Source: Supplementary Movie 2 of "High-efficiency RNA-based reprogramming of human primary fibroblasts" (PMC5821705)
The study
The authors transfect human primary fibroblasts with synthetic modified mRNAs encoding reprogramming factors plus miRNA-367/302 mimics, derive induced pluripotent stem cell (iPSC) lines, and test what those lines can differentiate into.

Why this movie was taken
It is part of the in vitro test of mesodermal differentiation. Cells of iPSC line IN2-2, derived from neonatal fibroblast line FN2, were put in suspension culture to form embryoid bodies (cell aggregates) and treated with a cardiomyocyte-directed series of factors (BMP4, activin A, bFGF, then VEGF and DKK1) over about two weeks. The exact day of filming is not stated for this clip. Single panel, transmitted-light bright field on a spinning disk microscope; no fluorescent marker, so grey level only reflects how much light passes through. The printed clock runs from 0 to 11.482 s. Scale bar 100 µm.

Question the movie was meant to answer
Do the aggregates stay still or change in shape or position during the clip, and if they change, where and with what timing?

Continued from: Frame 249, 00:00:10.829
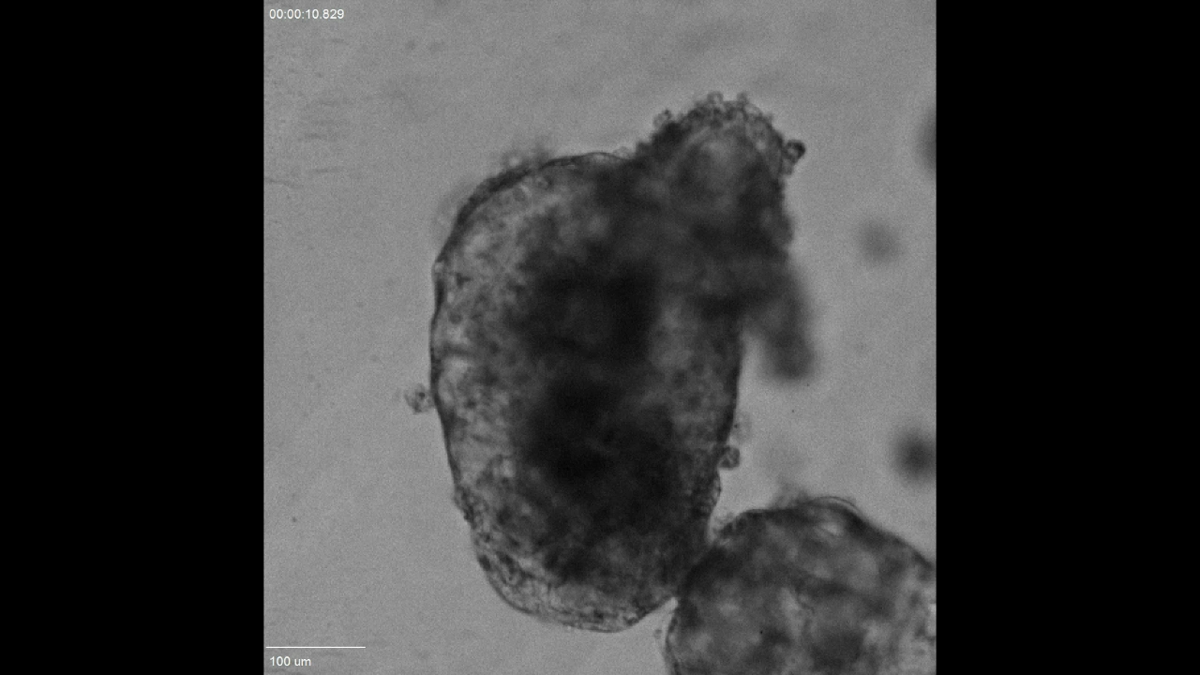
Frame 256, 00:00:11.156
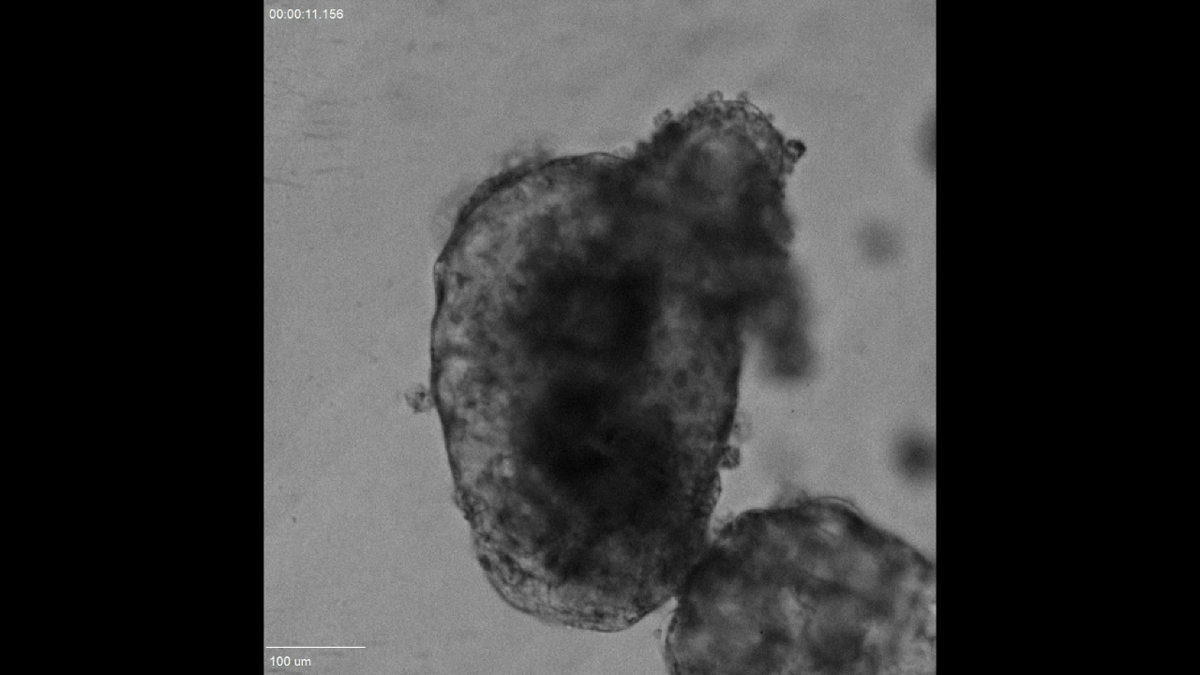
The embryoid body is releasing its fifth contraction, but the release is not yet complete. The upper core's edge has slid back toward the arm by roughly 2 µm and still lies about 1.5 µm from rest. The lobe's surface layer sharpens again, and its rounded cell lifts by about 1 µm. The opposite wall has already returned, whereas the arm's tip swings slightly further toward the main body and the touching aggregate is pushed slightly further, to about 0.6 µm. These late movements suggest parts that are dragged or pushed passively and lag behind the contracting core.

Such quick release argues against smooth muscle, which usually takes seconds to relax. Skeletal muscle can twitch this fast, but steady spontaneous pacing after BMP4, activin A, VEGF and DKK1 treatment better suits cardiomyocytes, though proof needs a marker or calcium recording. A period of about 2.5 s puts the sixth pull near 13 s, after the clip ends.

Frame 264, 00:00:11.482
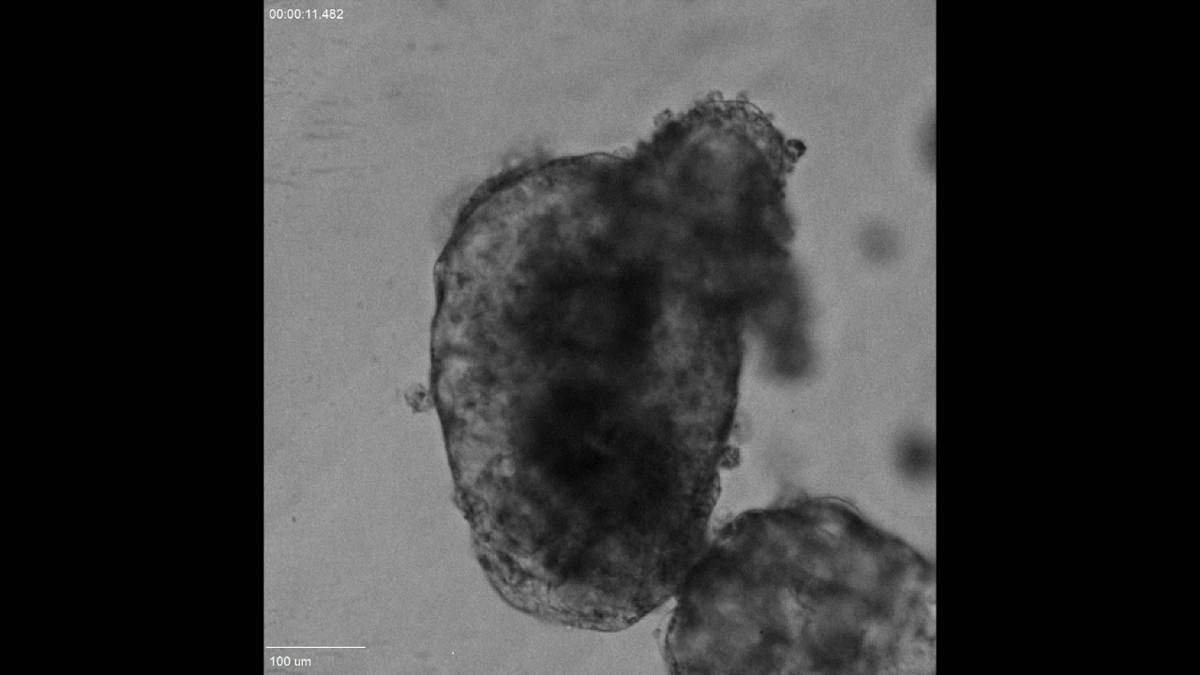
The embryoid body finishes its fifth recoil and returns to rest. The upper core's edge moves about another 1.5 µm toward the arm, the lobe's rounded cell makes its last 0.5 µm, the touching aggregate slides back by about 0.6 µm, and the arm follows outward with a few tenths of a micrometre left. The recoil at 11.156 s was therefore only about half complete. If cardiomyocytes drive the beat, the last crossbridges are probably detaching as calcium falls, with elastic neighbours easing back.

The clip thus shows five reversible pulls, roughly 24 per minute, strongest in the upper core, lobe and arm, with no lasting change of shape or position. Each pull also displaces the opposite wall, the far end and the touching aggregate by up to about 1 µm, probably passively. One pacemaker focus recruiting the same coupled cells best explains this, and it supports functional cardiac differentiation of IN2-2. How many cells contract, and their cardiac identity, remain unproven without calcium recording or markers.

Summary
IPSC-derived embryoid bodies can form cardiomyocytes under mesodermal and cardiac signals. In such cells, known from other work, spontaneous depolarisation spreads through gap junctions, calcium triggers actin-myosin shortening, and calcium removal allows relaxation. Here one region of the main embryoid body, its upper core with the adjoining lobe and arm, pulled and recoiled five times. Pulls were first seen at 1.026, 3.312, 5.927, 8.541 and 10.829 s, and recoil at 1.352, 3.965, 6.254, 8.868 and 11.156 s, the last complete by 11.482 s. The core's edge moved 5 to 6 µm in the three pulls caught most shortened and 3 to 4 µm in the second and fifth, which were probably caught off their peak; the lobe's rounded cell moved 1.5 to 2.5 µm. The tissue rested between pulls and returned to its starting shape. All onsets fit one period of about 2.45 to 2.53 s, roughly 24 per minute, so one pacemaker focus probably recruits the same coupled cells, with neighbours dragged along. Calcium, voltage and cell identity were not seen.

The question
The aggregates do not stay still. The main embryoid body changes shape reversibly, most strongly at the upper core, lobe and arm, without travelling. At each pull its opposite wall bulges outward and its far end pushes the touching aggregate, each by up to about 1 µm, while the free-floating clumps stay put, which argues against drift or flow. The movie answers whether, where and roughly when clearly: pulled frames such as 1.026 and 8.541 s contrast with rest at 0, 2.985, 9.194 and 10.502 s. It answers exact timing only partly, because 0.33 s between frames is coarse beside a twitch and can hide small variation. It supports cardiac differentiation of IN2-2 but cannot prove cardiac identity or show how many aggregates beat.

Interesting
The touching aggregate moves with every beat, by up to about 1 µm and almost as a single block. In the fifth beat it was still being pushed while the core was already relaxing. It is therefore probably pushed through the contact rather than contracting itself. It may lack cardiomyocytes, or contact may not have brought electrical coupling. The movement is fairly certain, its cause less so. Calcium imaging of both aggregates, pacing of the second one and connexin-43 staining would separate these.

The beat is slow and apparently regular, with rest filling most of each cycle. Other hiPSC-derived beating embryoid bodies, recorded at 37 °C, averaged 1.26 Hz with a range of 0.78 to 1.92 Hz (PMC6773847), against about 0.4 Hz here. Slow pacemaker depolarisation may set the rate, but cooling during filming could also lower it, since hiPSC-cardiomyocytes beat more slowly as temperature falls and stop near 20 °C (PMC10098744). Confidence is moderate from five beats. Longer, faster recordings at controlled temperature, with the HCN blocker ivabradine or isoproterenol, would test this.

Within a beat the parts do not move together. The opposite wall bulges early and has returned while the core is still relaxing, and the arm lags, creeping back over about half a second or more. Tissue moves toward the upper core from several sides, so the force probably arises there and reaches the rest through soft, viscoelastic tissue that absorbs most of the strain. A second, later contracting cluster in the arm is less likely but not excluded. Confidence is moderate for the order and low for the cause, since each beat is caught in only one or two frames. Fast volumetric imaging, cardiac troponin T staining of sections and stiffness mapping could distinguish these.

